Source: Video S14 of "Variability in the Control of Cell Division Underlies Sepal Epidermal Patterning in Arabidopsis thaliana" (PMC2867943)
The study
The authors image living Arabidopsis thaliana sepals, the outermost green floral organs, and follow individual cells of the outer epidermis, which ends up with a wide range of cell sizes. They combine this with computer modelling and compare wild type with plants altered in cell cycle inhibitors.

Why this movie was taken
It is one of three movies of lgo-1, a mutant with a single amino acid change in a cell cycle inhibitor of the SIAMESE family. A young sepal primordium was imaged by confocal microscopy every 6 h for 78 h (14 frames), shown as 3D renderings in a single panel. Epidermal nuclei (pATML1::H2B-mYFP) are gold; cell walls (propidium iodide) are described as green, though they look green to blue here. Coloured dots were added by hand: a cell and all its progeny carry the same colour. White outlines mark daughter nuclei of a division. Undotted nuclei are not tracked. No clock or scale bar is printed.

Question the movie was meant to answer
In this mutant, what do the tracked epidermal cells do as the sepal grows: do they divide, when and how often, and do their nuclei change in size?

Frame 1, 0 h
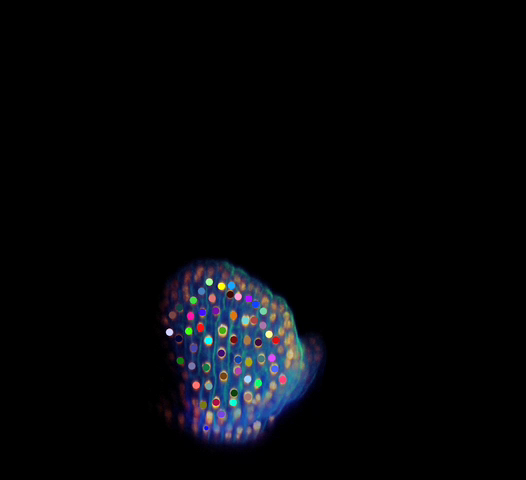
The outer epidermis of this young lgo-1 sepal is a single layer of cells that enlarge and either divide or endoreduplicate, copying DNA without mitosis. In wild-type sepals, cells that switch early to endoreduplication stop dividing, keep expanding and become giant cells with large nuclei, while cells that go on dividing stay smaller. SIAMESE-family inhibitors are known to restrain the cyclin-dependent kinases that drive mitosis, favouring endoreduplication. This movie therefore probes what epidermal cells do when one such inhibitor is altered. The histone H2B reporter, driven by an epidermal promoter, marks chromatin, so a nucleus becoming two reports division, whereas sustained nuclear enlargement without division would suggest endoreduplication; propidium iodide marks the walls.

At this point the primordium is a compact, curved hood, with part of another floral organ probably visible beside it. Its nuclei are closely spaced and its walls run mostly base to tip, arranging the cells in longitudinal files. Nuclei differ only modestly in size: a few in the middle and toward the base extend further beyond their dots, and none is conspicuously giant. Each of the several dozen dots marks one founder cell. A single time point cannot show which founders are cycling, or whether the slightly larger nuclei are in G2 or already endoreduplicating.

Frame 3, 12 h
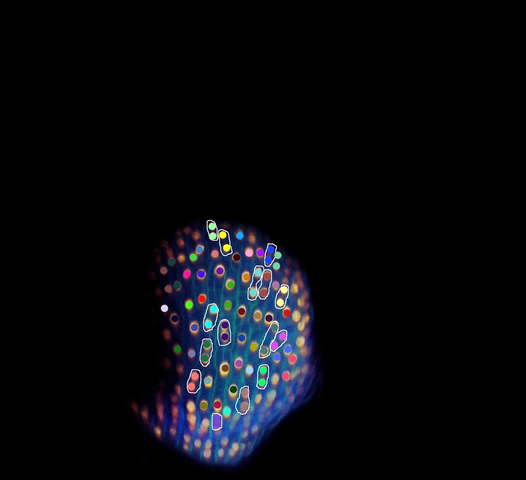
The lgo-1 epidermis is proliferating while the sepal elongates, with its cells entering mitosis asynchronously. By 12 h about 20 of the roughly 55 founders have divided once: six pairs of daughter nuclei appeared by 6 h and about 15 more by 12 h, from near the tip to the base. None has visibly divided twice. Most sister nuclei lie base to tip, so the new walls probably form across the files, adding cells along their length. One pair near the flank first appeared side by side, so this orientation is not fixed.

Several founders with larger nuclei, including the central one at 0 h and others at 6 h, then split into smaller daughter nuclei. Those nuclei were therefore probably in G2 before mitosis, not committed to endoreduplication. Other founders, including some mid-sepal and basal cells with sizeable nuclei, remain undivided; they could be slower-cycling or starting endoreduplication, and 12 h is too short to tell.

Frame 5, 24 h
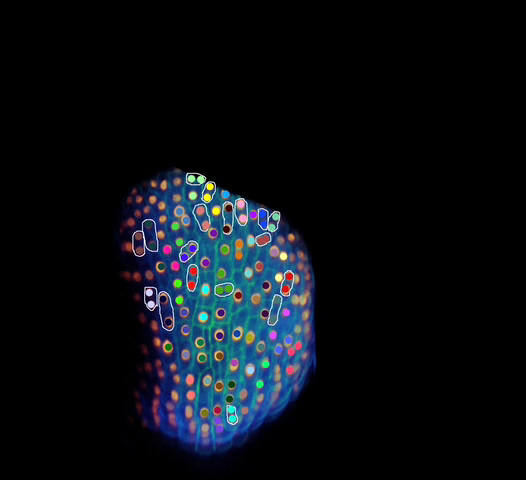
The lgo-1 epidermis keeps dividing at a similar pace per cell, and some lineages now complete a second cycle. About 20 more founders make their first visible division, so roughly 40 of 55 have divided. About 11 daughters also divide again, two by 18 h and the rest by 24 h. New pairs amount to about 17% of tracked cells by 18 h and 21% by 24 h, against 25% by 12 h, so more divisions come from more cells rather than from faster cycling. Near the tip, two founders whose daughters first appeared at 12 h each have a daughter divide again between 18 and 24 h, a cycle of roughly 12 h. Repeat divisions cluster in the distal half and flanks, so proliferation is uneven.

Most sisters still lie along the files, subdividing them while the sepal lengthens. However, a tip pair, a central pair and a distal flank pair lie across the files; their new walls probably run lengthwise and widen the tissue.

Some 13 founders remain undivided, mainly mid-sepal and basal, several with broad nuclei. Some divided founders' daughters nearby also have large nuclei, so size alone cannot separate G2 from endoreduplication.

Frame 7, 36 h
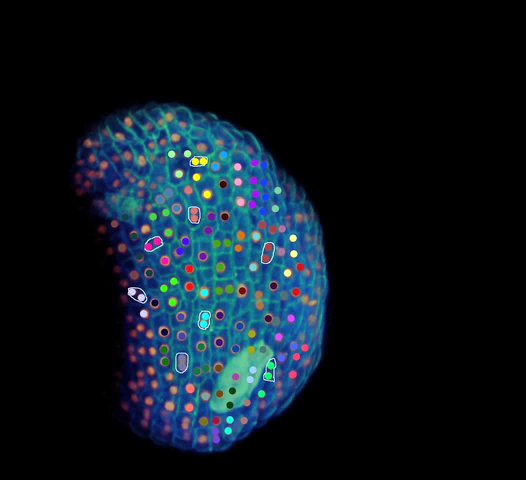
The lgo-1 epidermis keeps proliferating, and mitosis now reaches many of the slow mid-sepal and basal founders. About 17 daughter pairs appear by 30 h and eight more by 36 h, a fall from about 17% to 7% of tracked cells but too brief to call an exit from division. Eight first divisions, including one tip founder now seen as two cells without an outline, leave about five founders undivided. Several newly divided founders had broad nuclei at 24 h and now have smaller daughter nuclei, so they were probably in a long G2 rather than committed to endoreduplication.

Third-round divisions now begin. In a central lineage whose founder had divided by 6 h, a cell born by 18 h divides again by 30 h, a cycle of about 12 h; near the tip, a cell born by 24 h follows by 36 h. Roughly a third of the new pairs lie across or oblique to the files, so divisions probably add more width as the sepal lengthens and its tip arches over.

One undivided mid-sepal founder keeps a broad nucleus, a candidate for early endoreduplication, though not conspicuously giant. A bright body over the base at 36 h obscures some nuclei there.

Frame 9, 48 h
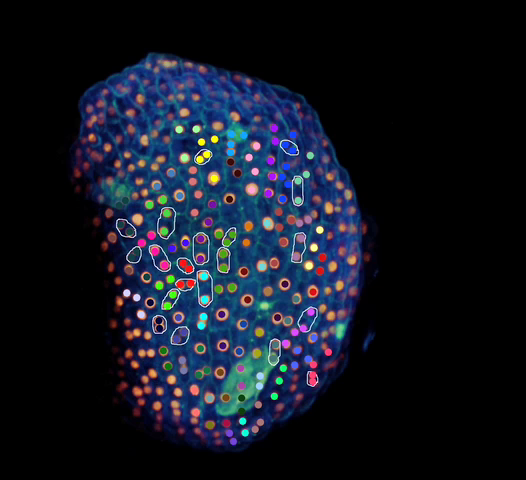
Division in the lgo-1 epidermis rebounds: about 19 daughter pairs appear by 42 h and 20 more by 48 h, so the dip at 36 h was no exit. At 13–15% of tracked cells per interval, however, the rate is below that of 18–30 h. By 42 h new pairs lie mostly near the tip and along one flank; by 48 h most are mid-sepal and toward the opposite flank. The sepal grows longer and broader.

A mid-sepal founder with a broad nucleus, probably the endoreduplication candidate flagged at 36 h, divides by 42 h, so it was more likely in a long G2. Nearby, one nucleus's H2B signal is unusually bright at 42 h and it has split by 48 h; chromatin was probably condensing for mitosis. On the distal flank, a cell born by 42 h divides again by 48 h, a cycle of at most 12 h.

One cell is probably lost. Two mid-sepal sisters separated by a new wall at 42 h are reduced to one tracked nucleus at 48 h, and a spot bright with propidium iodide, which enters dying cells, lies where the basal sister's nucleus was.

Two distal cells instead keep enlarging their nuclei, by roughly a half since 36 h, while close relatives divide. They may be endoreduplicating or still in G2. Only three basal founders remain undivided.

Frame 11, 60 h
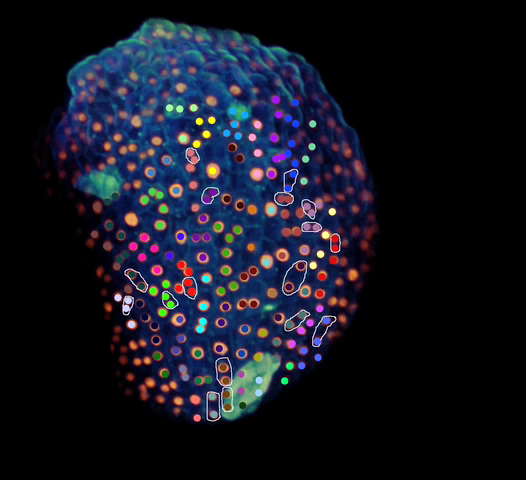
The lgo-1 epidermis keeps dividing, with about 16 new daughter pairs by 54 h and 17 by 60 h, but the rate per cell is falling: about 10% of tracked cells divide in each interval, against 13–15% over 36–48 h. Several basal lineages are no longer tracked. Some cells cycle quickly: one central daughter first seen at 48 h has divided again by 54 h, a cycle of at most about 12 h. Most pairs at 54 h lie across or oblique to the files, probably adding width; by 60 h orientations are mixed again.

By 60 h only four of the 17 new pairs lie in the distal third of the tracked cells and seven in the basal third, including the first division of a remaining basal founder. This suggests slowing from tip toward base, as known in growing sepals [PMC9931181], but one interval cannot establish it.

The two distal large-nucleus cells still have not divided, and their nuclei now have roughly twice the area of their smaller relatives'. Endoreduplication becomes more likely than a long G2, though H2B size alone does not measure ploidy.

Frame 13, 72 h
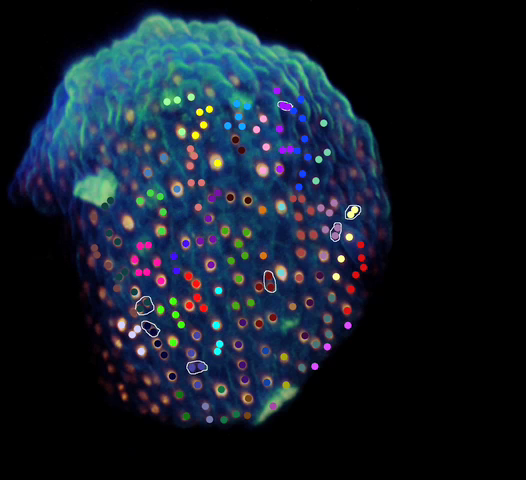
Division in the lgo-1 epidermis is slowing while the sepal keeps growing. About 12 daughter pairs appear by 66 h and only seven by 72 h, down from 17 by 60 h. The fall holds per cell, from about 10% of tracked cells to 6% and then 4% per interval, so cells leaving the tracked area do not explain it by their number alone, although the lost cells are basal and may have been among the more active. The 36 h dip was reversed, so this is a likely decline rather than a proven exit.

Only one new pair in each interval lies in the distal third of the tracked cells; most lie mid-sepal, along the flanks and in the basal half, as expected if division ends first near the tip. One distal-flank pair at 72 h shows that this slowing is incomplete. Some cells still cycle quickly: a flank daughter first seen at 60 h has divided again by 72 h, after roughly 12 h.

The two distal large-nucleus cells still have not divided and their nuclei have about doubled in area since 24 h, strengthening the case for endoreduplication. Two mid-sepal sisters also retain broad nuclei; neither has divided since they were born by 12 h, so they have probably left the division cycle too.

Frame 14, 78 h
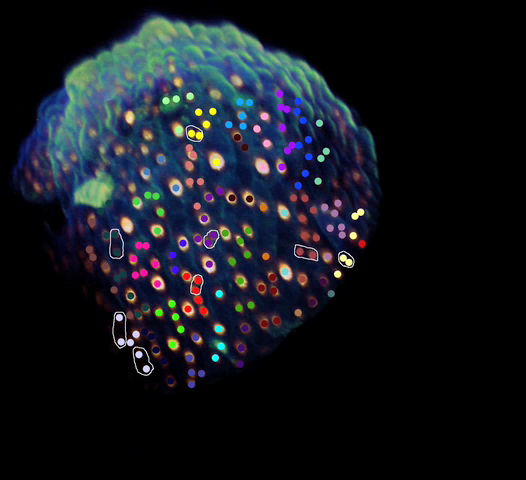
The lgo-1 epidermis ends this series still dividing, at a lower rate: eight new daughter pairs appear by 78 h, similar to the seven at 72 h. Because more basal cells have left the tracked area, the rate per tracked cell, about 4%, has not fallen further. New pairs lie mostly mid-sepal and along the flanks, two of them in one basal-flank lineage. A distal-centre cell also divides, so the pause there was not a full exit.

That dividing cell belongs to the same lineage as one of the two distal large-nucleus cells, which again do not divide. Relatives thus take different paths. The two mid-sepal sisters also stay undivided with broad nuclei, supporting endoreduplication, although brighter H2B signal makes size changes over this interval uncertain.

Over 78 h, nearly all founders divided, and persistent nuclear enlargement arose in their descendants, including daughters of first divisions born by 12 h. Their exit from division was therefore early; only the enlargement became obvious late. This fits the altered inhibitor failing to promote endoreduplication in most founders, but needs comparison with wild type.

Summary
The outer epidermis builds its cell-size range through the timing of two choices: divide and remain small, or stop dividing, endoreduplicate and expand. SIAMESE-family inhibitors are known to favour the second choice by restraining mitotic kinases. In this lgo-1 sepal, proliferation predominated. About 20 of 55 founders had divided by 12 h and about 40 by 24 h, when some lineages completed a second cycle; third rounds began by 30 h. Only three basal founders were undivided by 48 h, and 52 of the 54 founders followed after 0 h were seen to divide. Many broad nuclei split into smaller ones, suggesting a long G2 rather than early endoreduplication. New pairs stayed at 16–20 per 6 h from 42 to 60 h, but from a growing population: the share of tracked cells dividing per interval fell from about 17–25% at 12–30 h to 10% by 60 h and 4% at the end, with a brief dip at 36 h. The distal third's share of new pairs shrank too, from 11 of 19 at 42 h to one per interval from 66 h, in keeping with the tip-to-base end of division known in sepals [PMC9931181].

Meanwhile a few descendants stopped dividing and their nuclei enlarged. They come from early divisions: one distal cell and two mid-sepal sisters were born by 12 h and a second distal cell by 24 h, and none divided again by 78 h. Their arrest therefore began well before their nuclei became conspicuous, probably through endoreduplication.

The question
Nearly all tracked founders divide, asynchronously and usually repeatedly. Fast lineages cycle in about 12 h or less; others wait 30 h or more, one of them about 60 h, for a first division. Division continues to 78 h at a lower rate. Nuclei shrink after mitosis, while a minority of non-dividing cells gain nuclei about twice the area of small ones; in the two distal cells this is clear from about 48 h onward.

The movie answers clearly whether and when cells divide (outlined pairs at 24, 48, 60 and 78 h), within its 6 h sampling. It answers nuclear size only partly: enlargement is visible at 60 and 78 h, but ploidy is not measured and H2B brightness changes. A wild-type sepal from the same study also has single cells whose nuclei stand out by 24 h and reach about two to three times the area of small nuclei by 66 h, so this mutant did not abolish nuclear enlargement. One sepal each, perhaps starting at different stages, cannot measure the difference. Other work finds no 16C giant cells in lgo mutants [PMC5118908], so the large nuclei here have probably gone through fewer rounds of endoreduplication.

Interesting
1. Relatives can share or split fates. Two mid-sepal sisters both stopped dividing and kept or gained broad nuclei (12–78 h). A distal large-nucleus cell instead stayed single while its sister gave rise to five tracked cells. Inherited state and independent, perhaps random, decisions may both contribute. The histories are fairly certain, the cause is not. Test: compare sister correlations across many sepals with a cell-cycle phase reporter and DNA quantification.

2. Division orientation diversifies. Sisters lay mostly along the files at 12 h, but mostly across or oblique at 54 h. Walls may follow changing cell shape or tissue stress as the sepal broadens. Moderately sure, because curvature and nuclear movement can distort angles. Test: segment walls in 3D, map growth directions and image microtubules.

3. One cell probably dies. Of two mid-sepal sisters separated by a new wall at 42 h, the basal one loses its tracked nucleus by 48 h and a spot bright with propidium iodide takes its place and lingers to 72 h, while neighbours go on dividing. Repeated dye or imaging damage is as likely as a developmental cause, and debris is not excluded. Test: reimage with less dye and a second viability marker.

4. Some late pairs are small and tightly spaced, such as two mid-sepal flank pairs at 66 h and a distal one at 78 h, after neighbours had slowed. They could be stomatal-lineage divisions, which would keep a local pocket of mitosis active. This is a guess; no guard cells are resolved. Test: add stomatal-lineage reporters and extend imaging.

